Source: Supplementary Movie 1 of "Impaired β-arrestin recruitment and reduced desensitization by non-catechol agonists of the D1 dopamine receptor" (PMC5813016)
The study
The authors compare catechol and newly found non-catechol agonists of the D1 dopamine receptor, a G protein-coupled receptor. They measure cAMP signalling, receptor desensitization and recruitment of β-arrestin, a cytoplasmic protein that can bind activated receptors at the plasma membrane.

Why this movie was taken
It is the vehicle (no agonist) control for a set of live recordings in which other cells receive dopamine or a test agonist. The cells are human U2OS cells stably expressing human D1 receptor and β-arrestin2-GFP. Green is β-arrestin-GFP; the receptor is not shown. Imaging is by TIRF microscopy (488 nm laser, 100× oil objective), which shows mainly fluorescence at or very near the plasma membrane next to the glass. Single panel, 192 frames. The description says the movie covers the time before and 10 min after vehicle addition, but the printed clock runs from 00:00 to 03:58 (apparently min:s); the moment of addition is not marked in the frames seen. No scale bar.

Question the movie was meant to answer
How does β-arrestin-GFP at the plasma membrane behave over time when only vehicle is added?

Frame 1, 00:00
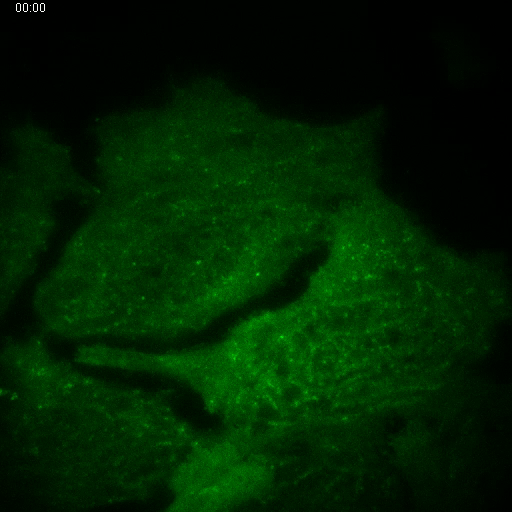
These U2OS cells carry the dopamine D1 receptor, a Gs-coupled receptor that raises cAMP when agonist binds. From work on this receptor family, an active receptor is then phosphorylated by GRK kinases, and β-arrestin2 moves from the cytosol onto it, uncoupling it from G protein and often delivering it to clathrin-coated pits. In TIRF, that recruitment would appear as β-arrestin-GFP brightening and gathering into many discrete puncta at the basal membrane. Vehicle should not activate the receptor, so this recording asks how much arrestin sits at the membrane, and how it shifts, without added agonist.

At the start the cells look largely unstimulated. β-arrestin-GFP forms a diffuse haze across each flattened footprint, most likely cytosolic protein within the thin illuminated layer, with only sparse, mostly dim puncta. The puncta may be arrestin at coated pits, through low basal receptor activity or its own clathrin and AP2 binding, but the unlabelled receptor leaves this open. The central cell, with a narrow process reaching between its neighbours, is brighter and more mottled, which could mean higher expression or closer adhesion rather than more recruitment. Its dark patches and streaks probably mark organelles, stress fibres or uneven contact that exclude cytosol. This pattern is the baseline for later frames.

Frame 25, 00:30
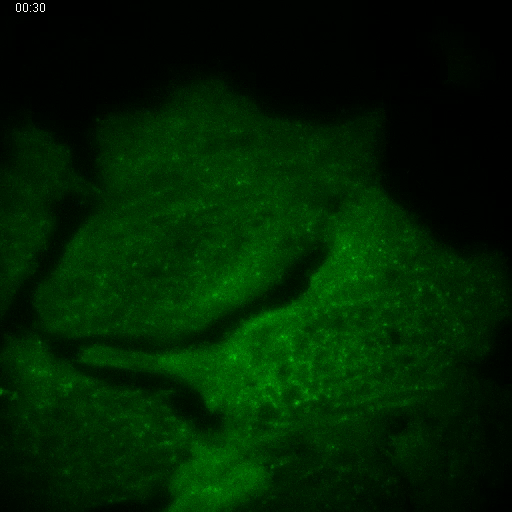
Β-arrestin2 stays largely cytosolic over these 30 seconds, with no sign of receptor-driven recruitment: the diffuse haze persists in every cell, and the puncta stay sparse and become fainter. From work on activated receptors, sustained recruitment would brighten and multiply puncta across the basal membrane, and nothing like that has begun here. Because the time of vehicle addition is unknown, this may still be pre-addition baseline.

Individual puncta do turn over. In the large upper cell, one of the brightest spots weakens and another, beside the gap facing the central cell, loses about half its contrast late in the interval, while a small cluster near the base of the central cell's process persists. Short-lived spots would fit coated pits forming and leaving the membrane, which takes about a minute in other cells (PMC2731173), but arrestin unbinding is also possible. Puncta soften across all the cells together while the haze keeps its brightness to about 1%, which points to focus drift more than bleaching. Most outlines hold, but the lower-left cell is already edging into the gap below the process, probably by slow lamellar spreading.

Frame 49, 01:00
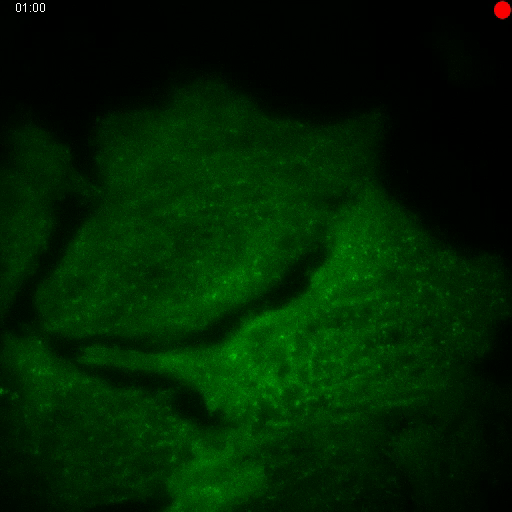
Β-arrestin2 remains in its resting distribution, with no build-up at the basal membrane: the haze keeps its cell-to-cell differences, and the puncta are no more numerous and slightly softer by 01:00. A marker dot first appears at 01:00, probably signalling vehicle addition. If so, everything until now is pre-addition baseline, and the weak puncta reflect the cells' own basal state. It is too early to read any response to the addition.

Some arrestin assemblies last longer than others. The cluster at the base of the central cell's process is still in place, and a spot beside the gap in the large upper cell persists though dimmer. About half of the puncta present at the start are still found at their original places, many more than chance would give. Stable sites could be long-lived clathrin plaques or arrestin held at adhesions, but neither is labelled. From about 00:40 the bright, lobed sheet below the central cell begins to dim, by nearly a tenth, and its upper lobes shrink back. Its neighbours keep their brightness, so that sheet is probably thinning, withdrawing or lifting from the glass. The late softening of puncta could be slight defocus rather than arrestin release.

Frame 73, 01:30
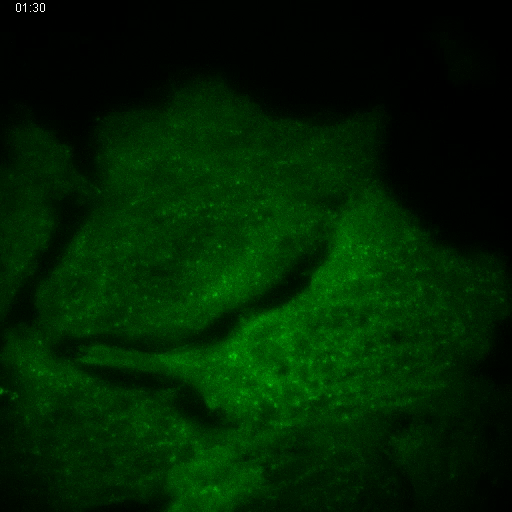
Β-arrestin2 still shows no receptor-driven recruitment, as expected if vehicle leaves D1 receptors inactive. The marker dot stays until 01:20. The paper's dopamine recording carries the same dot at the same clock times, and its puncta are already about half again as contrasted at 01:30, so the dot very probably marks the addition and recruitment, if triggered, would be starting to show here.

Puncta do become crisper, but they do so in every cell at once within about a second, near 01:12, and then stop: the haze does not drain and the spots do not keep intensifying. A step that sudden and uniform is refocusing, not arrestin arriving on receptors, and it confirms that defocus caused much of the earlier softening.

The cluster at the base of the central cell's process brightens for some ten seconds around 01:15 to 01:20 and then settles back. It has now lasted 90 seconds, longer than a typical coated pit of about a minute (PMC2731173), which fits a stable plaque or adhesion-linked site. The central cell also pushes a dim, thin lobe into the gap facing the upper cell, probably by ordinary actin-driven edge activity.

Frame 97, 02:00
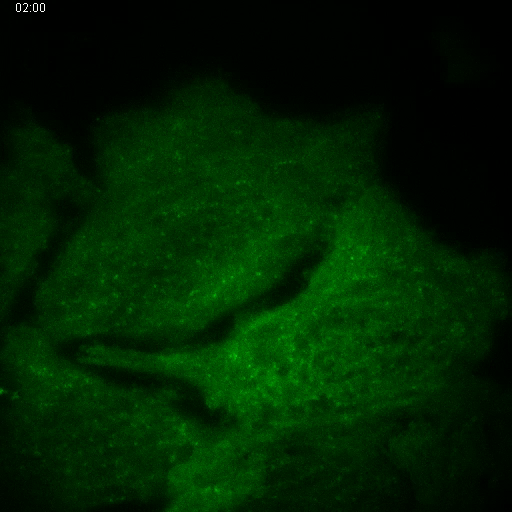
Β-arrestin2 stays in its resting, mostly cytosolic state, which fits D1 receptors remaining largely inactive. By the printed clock the cells are now about 40 to 60 seconds past the probable addition. In the paper's dopamine recording, puncta contrast has nearly doubled by this point, while here it is unchanged overall. Puncta soften locally in the lower part of the central cell, by about a tenth, and hardly at all in the lower-left cell, while those of the upper cell hold. The softening is therefore patchy, as local changes in membrane height would give, rather than a common loss or gain of arrestin.

Basal turnover continues. In the upper cell, a spot near the top of the gap stands out at 01:50 and is gone about ten seconds after it appeared, too briefly for a typical full coated-pit cycle, so perhaps transient arrestin binding. The cluster at the base of the central cell's process has lasted two minutes but is about a quarter weaker than in the first minute. The central cell's dim lobe nearly bridges the gap to the upper cell between about 01:40 and 02:00, and a second small finger juts into the gap higher up. Such thin protrusions are probably lamellipodial and independent of receptor signalling. At its far end, the process begins to notch.

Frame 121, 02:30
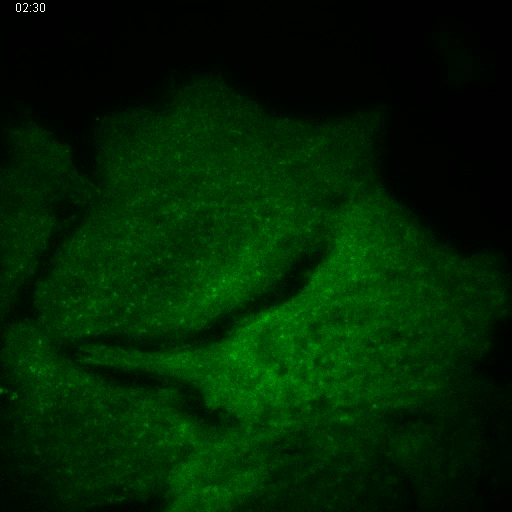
Β-arrestin2 remains mostly cytosolic, with no accumulation at the membrane. The cells are roughly 70 to 90 seconds past the probable vehicle addition; in the paper's dopamine recording, puncta contrast by now is about two and a half times its pre-addition level, so the absence of recruitment here carries real weight. The central cell's haze rises by 2 to 3%, so its puncta stand out less, especially toward its outer side, while puncta in the upper and lower-left cells become slightly clearer. Neighbours moving in opposite directions fit small differences in membrane height or focus better than arrestin release, and the steady haze argues against bleaching.

The cluster at the base of the central cell's process survives, at about three quarters of its early contrast. A spot deeper in that cell brightens again around 02:25 at a site that has held arrestin since the start, so some sites fluctuate without dissolving. The central cell's lobe in the gap flattens into a smoother margin. Meanwhile the cell at the far left is spreading into the gap it shares with the upper cell, which has lost about a third of its open area since the start, and the end of the central cell's process splits along a dark cleft. These edges are moving without any receptor stimulus.

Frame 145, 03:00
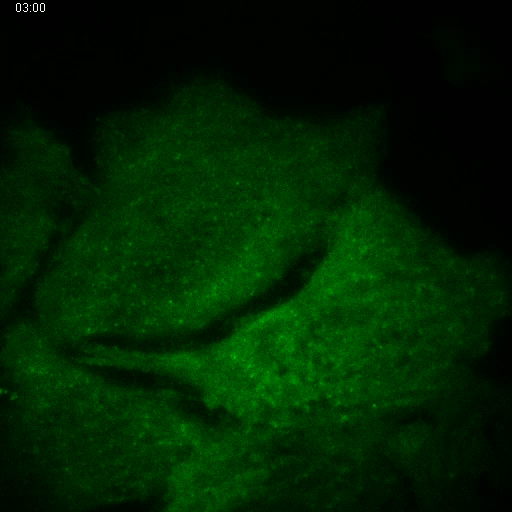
Β-arrestin2 stays mostly cytosolic, still with no cell-wide recruitment, about 100 to 120 seconds past the probable addition, which strengthens the case that vehicle leaves D1 receptors largely inactive. Puncta blur for a few seconds, worst at about 02:39 and most strongly in the central cell, then return within about a second. That is a momentary loss of focus, so neither the fading nor the recovery reports arrestin leaving or joining the membrane.

Between these moments the basal pattern is steady. The brighter band inside the central cell's gap-facing edge has been there since the start and its signal changes by only a percent or two, so this edge shows no real gain of arrestin; small puncta near it come and go. In the upper cell the haze beside the gap dims by about 4%, but its spots turn over rather than fading together, some weakening as others appear. The cluster at the base of the process persists at three minutes, still consistent with a stable plaque or adhesion-linked site.

The clearest change is at the cell borders. The gap beside the tip of the central cell's process closes as adjoining cytoplasm fills it, and the lower-left cell keeps advancing below the process base, probably by lamellar spreading.

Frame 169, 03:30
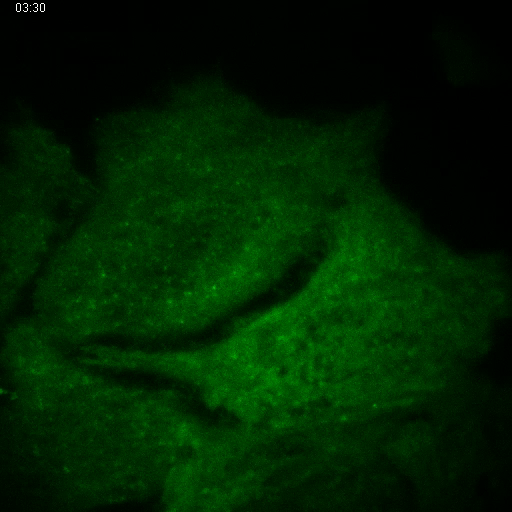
Β-arrestin2 remains mostly cytosolic, now roughly 130 to 150 seconds after the probable vehicle addition, with no cell-wide recruitment to suggest D1 receptor activation. The central cell's haze is essentially unchanged while its puncta lose about 5% of their contrast, most toward its outer side, by 03:30. A steady haze with slightly blurred spots fits that part of the cell drifting out of focus better than arrestin release. The long-lived cluster at the base of the process recovers briefly just after 03:05 and then weakens after about 03:15.

In the upper cell, by contrast, several puncta near the gap and further inside brighten by 03:25 to 03:30, at sites that were dim a minute earlier. Their appearance one by one, while other spots in the same cell do not change, fits basal arrestin turnover better than a shared response to vehicle.

The borders continue to remodel. The far-left cell has now filled about half of the gap it shares with the upper cell, probably as a thin lamella spreading over the glass, and the bright sheet below the central cell stays about a quarter dimmer than at the start and has lost its crisp outline, probably through thinning or detachment.

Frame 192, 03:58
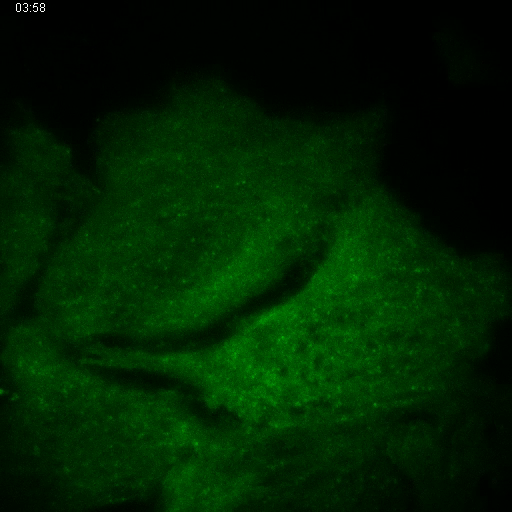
Β-arrestin2 ends the recording still mostly cytosolic, about 160 to 175 seconds after the probable vehicle addition by the printed clock. The haze does not drain into bright puncta, and puncta contrast ends within a few percent of its level just before the addition, so these cells show no sign of sustained D1 receptor-driven recruitment. In the paper's dopamine recording it ends more than two and a half times higher.

The basal pattern keeps shifting locally. After a soft moment at about 03:35, the central cell shows crisper small puncta within a second or two, especially in its lower part and toward its outer side, while the upper cell blurs and loses the gap-side spots that stood out at 03:30. So abrupt and opposite a change in neighbours fits a new focus that favours one cell over the other, although a modest change in arrestin assemblies cannot be excluded.

The cluster at the base of the process is at its weakest, about 40% below its first-minute contrast, and no longer clearly outshines other spots nearby, so this long-lived site is probably dispersing. The cell borders have remodelled: the gap along the far-left cell keeps only about a third of its open area, and the far end of the central cell's process is dimmer and split. The stated 10 minutes and printed clock disagree, leaving the true observation time uncertain.

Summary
D1 is a Gs-coupled receptor. Agonist binding and GRK phosphorylation draw cytosolic β-arrestin2 to the plasma membrane (PMC10095280), and in related receptors often into clathrin-coated pits. In TIRF, strong recruitment would replace haze with many bright puncta. Here β-arrestin2-GFP stayed mostly diffuse, probably cytosolic, with dim scattered puncta. Total signal stayed within a few percent, so bleaching was slight. A marker dot, visible from 01:00 to 01:20, very probably signals vehicle addition: the agonist recordings carry it at the same clock times, and dopamine and SKF-81297 puncta grow around and after it. Puncta softened over the first minute, sharpened in every cell within about a second near 01:12, blurred briefly near 02:39, and near 03:37 sharpened in the central cell while blurring in the upper one; focus explains most of this. Cell borders moved steadily: neighbours advanced into the gaps to the left of the upper cell and below the central cell's process, the far end of the process dimmed and split while its shaft kept its width, and a bright sheet below the central cell faded. These margins remodelled without widespread arrestin recruitment.

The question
With vehicle alone, β-arrestin-GFP at the basal membrane shows no sustained, cell-wide increase. It remains a haze with sparse puncta that fluctuate locally, and the contrast of puncta at 03:58 is within a few percent of its level just before the dot. Measured the same way, it ends about 2.6-fold higher with dopamine, about 4-fold higher with SKF-81297 and only 10 to 20% higher with PF-6142. The movie therefore answers the question clearly for this field and recorded interval, but only partly for the full stated period, because the clock conflicts with the stated 10 minutes. Refocusing alone shifted puncta contrast by roughly 10%, so a rise or fall that small would be hidden. The dopamine recording shows that cells of this type can respond, but not that these particular cells would.

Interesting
First, many arrestin sites are long-lived. About half the puncta seen at the start are still at the same place a minute later and about a third at the end, where chance would give about one in twenty or fewer. In other cells, coated pits last about a minute and clathrin plaques several minutes (PMC2731173), so the stable fraction could be plaques, adhesion-linked arrestin, repeated pits at one site or immobile aggregates. The cluster at the base of the central process lasted most of the recording but ended about 40% weaker. Persistence is fairly certain, identity is not. Clathrin and paxillin co-imaging, FRAP and a clathrin-binding-deficient arrestin would separate these.

Second, the bright lobed sheet below the central cell loses about a quarter of its signal from about 00:40 onward, while adjacent cells hold or gain. It could be a lamella thinning or lifting, or an overlap between cells being lost. The fading is certain, the cause is not. A cytosolic dye imaged in TIRF and widefield together would test it.

Third, neighbours fill the gaps: the one along the far-left cell loses about two-thirds of its open area, mostly after 01:30, and the one below the process base narrows by about half. Spreading lamellae are likely, though a change in membrane height could contribute. A membrane dye with interference reflection imaging would distinguish these; Arp2/3 inhibition would test branched-actin protrusion.

